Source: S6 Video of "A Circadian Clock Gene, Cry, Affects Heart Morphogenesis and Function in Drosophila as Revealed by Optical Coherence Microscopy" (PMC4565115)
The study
The authors use optical coherence microscopy (OCM), a label-free method that forms images from backscattered light, to follow the heart of living Drosophila from larva through pupa to adult. They also silence the circadian clock gene dCry by RNAi in heart and mesoderm and compare with controls (24B-GAL4/+).

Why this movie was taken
It is one of a series of recordings, one per developmental stage. This one is pupa day 4, about 88 h after pupa formation, imaged across the heart at abdominal segment A1. The genotype is not stated; it is probably a control. Top: transverse OCM section in greyscale (no fluorescent marker; brightness is backscattered light). Bottom: graph of chamber area (µm²) against time (s), drawn as the movie runs, with a red asterisk at the current time point. The time axis runs to about 6.2 s; acquisition was at 128 frames per second, and the 399 movie frames suggest about 16 ms per frame. No scale bar.

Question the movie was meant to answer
What does the heart chamber do over a few seconds at this stage, and if its area changes, how often, how much and how regularly?

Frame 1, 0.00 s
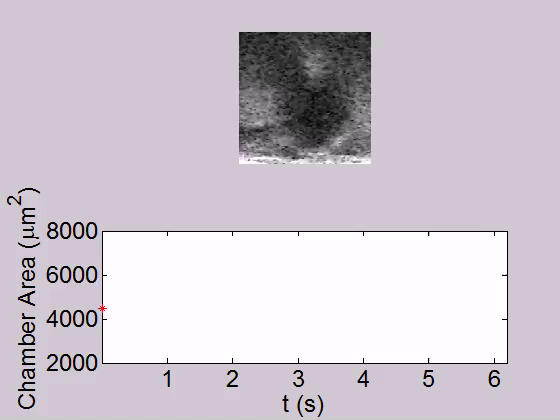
The Drosophila heart is a muscular tube beneath the dorsal midline, its wall a single layer of paired cardiomyocytes around a hemolymph-filled lumen. From other work, its beat is myogenic: calcium entry and release drive actomyosin shortening, which narrows the lumen and pushes hemolymph along the tube, while relaxation and elastic attachments reopen it and valved ostia let hemolymph back in. Metamorphosis rebuilds this organ. The larval aorta in the anterior abdomen is remodelled into the adult heart, A1 becomes its largest segment (PMC10710430), and a sheet of longitudinal muscle forms under the ventral wall from about 48 h (PMC5044875); beating slows and pauses during mid-pupal life. At about 88 h the fly is close to eclosion, so this recording tests whether the rebuilt chamber pumps, and how fast, how deeply and how regularly.

At this instant the A1 chamber holds hemolymph, which scatters little light, so the lumen is a dark, rounded space bounded by brighter tissue, just inside a strongly scattering layer that is probably the dorsal cuticle. The cardiomyocyte wall is too thin to separate clearly from its surroundings. The measured area is about 4,500 µm², equivalent to a circle roughly 75 µm across. One time point cannot say whether the chamber is filling, emptying or at rest, or how full it is.

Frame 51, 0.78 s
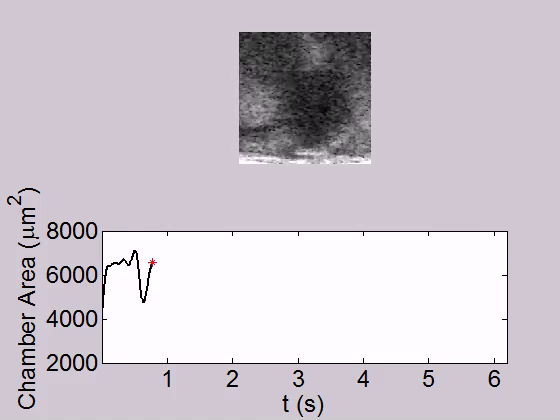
The rebuilt A1 chamber is pumping: its cardiomyocytes complete one full contraction and most of the following relaxation here. The first frame now looks close to end-systole, because the lumen refills from about 4,500 to 6,400 µm² within roughly 0.1 s. The wall then stays relaxed for about 0.3 s near 6,500 µm². After a brief rise to about 7,100 µm², the lumen shrinks to about 4,800 µm² in just over 0.1 s, a loss of roughly one third, and it is back near 6,600 µm² by 0.78 s.

Such quick shortening fits synchronous calcium-triggered actomyosin contraction, and the nearly equally quick reopening fits calcium removal plus elastic recoil. The brief rise is a real swelling, because the sides and the ventral edge of the lumen both move outward; hemolymph pushed in by a neighbouring segment contracting first is one possible cause. During contraction the scattering ventral tissue moves toward the lumen and the sides follow about 25 ms later, while the cuticle side stays put. Width and depth shorten by similar fractions, so the wall closes both ventrally and laterally against a fixed dorsal side. The two minima are about 0.6 s apart, but one interval cannot show regularity.

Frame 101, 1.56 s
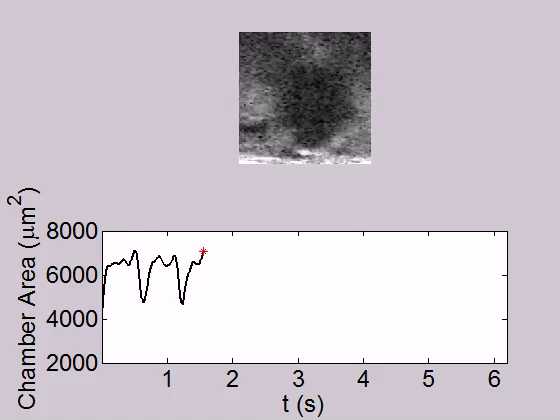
The A1 cardiomyocytes fire a second full beat almost identical to the first. The lumen falls from about 6,900 to 4,700 µm² in roughly 0.12 s, again losing about one third of its area, then takes about 0.16 s to recover to 6,600 µm². The two fully recorded minima are about 0.6 s apart (near 0.64 and 1.23 s), close to the first spacing, so the myogenic pacemaker is running at roughly 1.7 Hz so far. Refilling is somewhat slower than emptying, so my "nearly equally quick" was too generous; calcium removal and elastic reopening probably lag behind active shortening.

The pre-contraction swelling recurs, again with the sides and ventral edge moving outward together, after a pause in which the lumen is only partly distended. Filling therefore has two stages, a quick reopening and a late top-up, which fits recoil followed by hemolymph pushed in by another segment, though this section cannot show flow. A new rise to about 7,100 µm² is now under way, only 0.45 s after the last pre-beat peak, so the next contraction may come slightly early. During contraction the ventral tissue and both sides again close toward the dorsal side.

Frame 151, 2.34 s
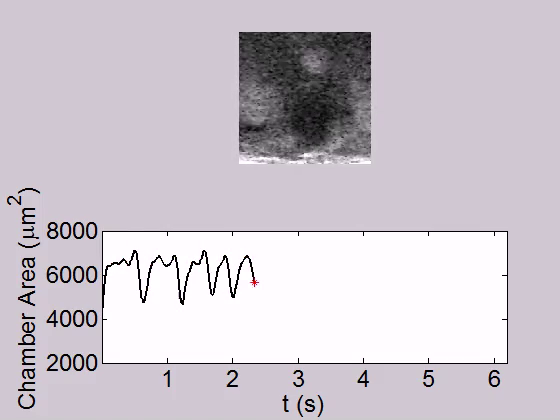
The A1 cardiomyocytes speed up, from about 1.7 to 3 beats per second. The third contraction comes early, as suspected, with its minimum near 1.69 s. A fourth follows near 2.01 s, so the spacing shrinks from about 0.6 to 0.46 and then 0.32 s. A fifth is under way, the lumen already down to about 5,700 µm², so my steady 1.7 Hz was only a slow spell.

Each contraction still takes about 0.12 s; what disappears is the relaxed pause, as refilling runs almost directly to about 6,900 µm² and into the next beat. The chamber therefore still fills. The traced area empties only to 5,000-5,100 µm², slightly over a quarter, but the ventral edge and sides in the sections close at least as far as in the first two beats. Weaker contraction is therefore not shown; the small difference in area may be uncertainty in outlining the wall.

The pacemaker probably reaches threshold sooner, through neurohormonal input or a switch of pacemaker site. In other work, hemolymph flow in the adult fly heart periodically reverses (PMC11925464), but one section cannot show direction.

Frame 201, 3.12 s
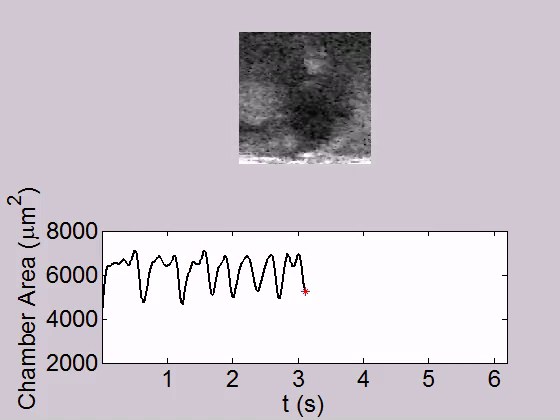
The A1 cardiomyocytes keep beating fast, with small changes in spacing. The fifth contraction bottoms near 2.38 s and the sixth near 2.71 s, 0.37 and 0.33 s after their predecessors, so the pacemaker holds roughly 3 Hz in this stretch. A seventh is under way, with the lumen already down to about 5,250 µm² and scattering ventral tissue again closer to it.

The traced area makes the fifth beat shallow (about 6,900 to 5,300 µm²) and slow, and the sixth deeper (4,950 µm²). In the sections, however, ventral edge and sides close about equally far in both and take about 0.12 s each time, so a real difference in strength is doubtful.

The sixth refill is quick, about 0.12 s, so refilling does not always lag. The traced area then dips to 6,400 and returns to 7,000 µm² before the seventh contraction. The ventral tissue does not move inward during the dip, which argues against a weak partial contraction and suggests an outlining error. The sides and ventral edge then spread outward just before contraction, as they did before the earlier beats, so the late top-up persists at the faster rate.

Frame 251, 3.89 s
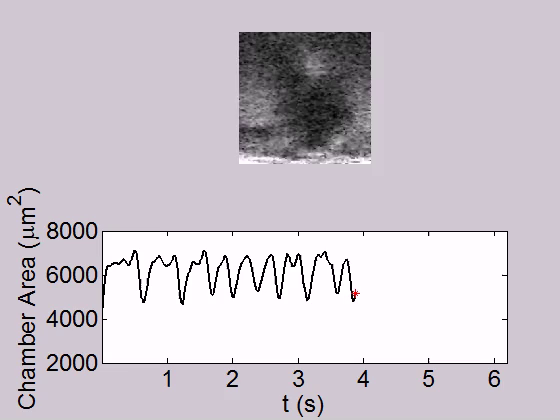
The A1 cardiomyocytes keep pumping, but their timing becomes more irregular, so the 3 Hz spell did not last. The seventh, eighth and ninth contractions bottom near 3.14, 3.60 and 3.85 s, at intervals of about 0.43, 0.46 and 0.25 s. The last is the shortest so far, and these three average about 2.6 Hz.

Before the eighth beat the traced area falls slowly from about 7,050 to 6,450 µm², as if contraction began in two steps. The sections show the reverse: the ventral tissue keeps withdrawing and the sides keep spreading until about 3.52 s, when the lumen is near its widest. The wall then closes in a single quick movement of about 0.11 s. The eighth beat is therefore an ordinary fast contraction after a late top-up, and at least as complete as its neighbours, although the trace makes it shallow (about 5,150 µm²). The early ninth beat reaches about 4,800 µm² in the trace and closes to much the same extent in the sections, so a short interval has not visibly weakened contraction.

At each contraction the scattering ventral tissue approaches the lumen and the sides follow, then both retreat. A second pacemaker site firing out of step could explain the uneven rhythm, but one section cannot test this.

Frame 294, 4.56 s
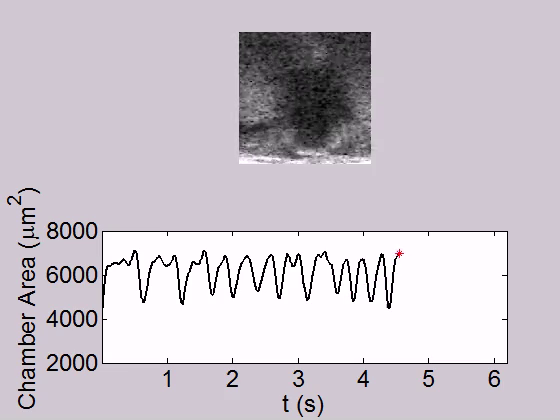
The A1 cardiomyocytes run through their fastest and most even stretch so far without any visible loss of contraction. The tenth and eleventh contractions bottom near 4.12 and 4.39 s, so with the ninth they make three successive intervals of about 0.25-0.28 s, close to 3.8 Hz. In the traced area the tenth empties the lumen from about 6,700 to 4,800 µm² and the eleventh from 6,950 to 4,500 µm², the deepest complete beat yet. In the sections the eleventh closes the lumen no further than several slower beats, so stronger contraction is not established.

Short intervals thus leave the beat intact: calcium handling probably recovers well within a quarter of a second. A neurohormonal signal or a faster pacemaker site could raise the rate without needing to change force.

Refilling keeps pace: the lumen is back near 7,000 µm² about 0.17 s after the last minimum, with the scattering ventral tissue withdrawn again. Shortened relaxation therefore has not prevented the chamber from filling.

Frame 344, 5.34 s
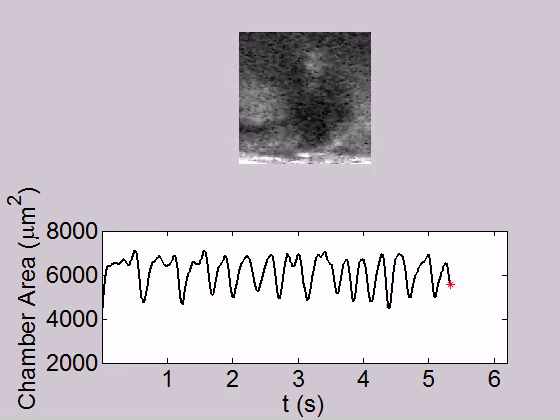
The A1 cardiomyocytes slow again after only three short intervals. The twelfth and thirteenth contractions bottom near 4.71 and 5.09 s, at intervals of about 0.33 and 0.38 s. Both empty the lumen from about 7,000 to 5,000 µm²; in the sections they close as far as the beats around them, so the fall in rate brings no clear change in strength.

Filling after the twelfth beat shows its two stages clearly. The traced lumen takes about 0.28 s to reach 6,950 µm², slowing partway. The ventral tissue withdraws early and holds, then the sides spread and the ventral edge moves out again just before the thirteenth contraction. Recoil probably reopens the wall first and hemolymph inflow tops it up. After the thirteenth, traced filling stops near 6,550 µm² when a fourteenth contraction interrupts it, and the sections are also slightly less distended than before most other beats. The lumen is already down to about 5,600 µm², with scattering ventral tissue brighter and closer again. An early beat can therefore cut filling slightly short, qualifying my last note.

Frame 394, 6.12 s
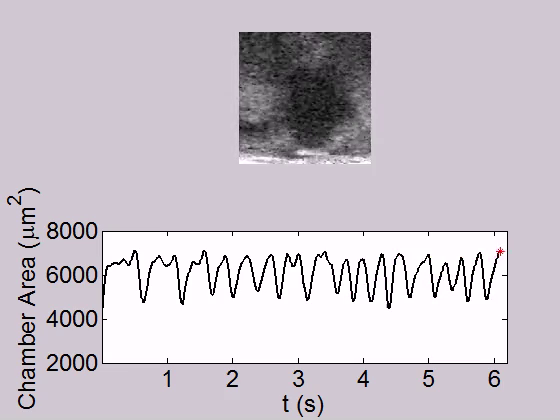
The A1 cardiomyocytes run a second fast bout, and contraction survives a slightly shortened filling. The fourteenth, fifteenth and sixteenth contractions bottom near 5.35, 5.60 and 5.88 s, at intervals of about 0.24-0.30 s, close to 3.8 Hz again. By the traced area the fourteenth, starting from the cut-short filling, only takes the lumen from 6,550 to 5,300 µm² (about 19%), while the next two empty it to 4,800-4,900 µm² (about 30%). In the sections the fourteenth closes almost as far as the others, so any loss of strength is small and a filling effect on force remains a guess.

The lumen is now back near 7,100 µm², with scattering ventral tissue withdrawn. From first to last complete minimum, the rebuilt chamber averages about 2.9 Hz, with intervals of 0.24-0.6 s and traced losses of about 19-35%. It thus pumps vigorously but irregularly, alternating slow and fast spells. The rhythm varies clearly; how much each beat varies in depth does not stand out from the uncertainty of the outline. The cause of the rate switching remains unresolved.

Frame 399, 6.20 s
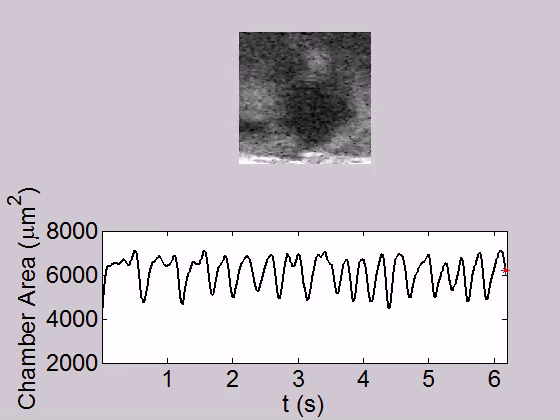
The A1 cardiomyocytes begin a seventeenth contraction from one of the fullest fillings in the traced record. The lumen holds near 7,100 µm² for a few hundredths of a second, then shrinks with gathering speed to about 6,200 µm², as expected when calcium activation recruits actomyosin force. The scattering ventral tissue brightens and has moved most of the way toward its contracted position, while the sides are still widely spread and the cuticle side hardly moves. The ventral edge therefore leads and the sides have yet to close, the same order as in earlier beats; staggered activation or the geometry of the conical chamber could produce it.

By the graph's clock, almost 0.3 s has passed since the last minimum and the chamber is still emptying. This cycle will therefore outlast the preceding 0.24-0.30 s intervals, so the second fast bout, like the first, held for just three short intervals. Such brief bouts suggest pacemaker timing that shifts from beat to beat, faster than circulating hormone alone would probably act. How far this beat empties the chamber cannot be known, because the recording ends before its minimum.

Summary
The fly heart is a tube of cardiomyocytes that shorten to expel hemolymph, then relax and are reopened by elastic attachments. Here, about 88 h after pupa formation, the rebuilt A1 chamber pumps throughout. It is near end-systole at 0.00 s (about 4,500 µm²) and refills within 0.1 s. It then completes sixteen full contractions and starts a seventeenth before the recording ends at 6.20 s.

The first beats are slow (minima at 0.64 and 1.23 s), separated by a relaxed plateau. From 1.69 s the chamber beats faster but unevenly, and most of the plateau disappears. Two brief fast bouts near 3.8 Hz follow (about 3.6-4.4 s and 5.1-5.9 s), with slower beats between them. Contraction takes about 0.1-0.15 s whatever the rate, so rate changes mainly through the time spent refilling and at rest. The ventral edge closes first and the sides about 25 ms later, shortening the lumen by similar fractions in depth and width, while the dorsal side stays put. The lumen swells outward just before contraction. Calcium handling and pacemaker activity are inferred, not imaged.

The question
The chamber contracts and refills rhythmically but irregularly. Sixteen minima between 0.64 and 5.88 s give a mean of about 2.9 Hz, with intervals of 0.24-0.6 s that vary by roughly 30% around their mean. Traced area cycles between about 6,500-7,100 µm² filled and 4,500-5,300 µm² contracted, a loss of 19-35% per beat. The sections confirm every beat and its timing, but not the beat-to-beat differences in depth, nor two small dips of the trace (2.86-2.95 and 3.42-3.53 s). The movie answers clearly for rate and regularity in this animal over six seconds. It answers only partly for the stage, because it shows one animal and one segment, and the genotype is unstated. The paper's companion A1 recordings place it between a shallow, slower, uneven beat at about 64 h and a faster, deeper, also uneven one in the day-1 adult. In other late pupae, example resting rates are 2.5 and about 3 Hz (PMC7324573).

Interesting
1. The rhythm changes within a few beats. Competing pacemaker sites, beat-direction reversals or an immature pacemaker could explain this, although the companion adult is uneven too. The irregularity is certain; its cause is a guess. Longer recordings at two segments, with calcium imaging, would show where each beat starts.

2. Contraction looks much the same whatever the interval before it. The graph ranks beats from 19% to 35%, but the movement of the walls does not follow that ranking, so the spread may be largely outlining uncertainty. I am moderately confident that fast beats are not clearly weaker. Optical pacing at set intervals, with sharper wall outlines and calcium imaging, would test this.

3. The chamber closes from its ventral edge and sides, the ventral edge leading, against a still dorsal side. Dorsal attachment, or the ventral longitudinal muscle that forms during pupal life (PMC5044875), could contribute. I am fairly sure of the order, although tissue moving through the section could mimic part of it. Tracking labelled wall cells in volumes, and cutting or genetically weakening the attachments, would test it.

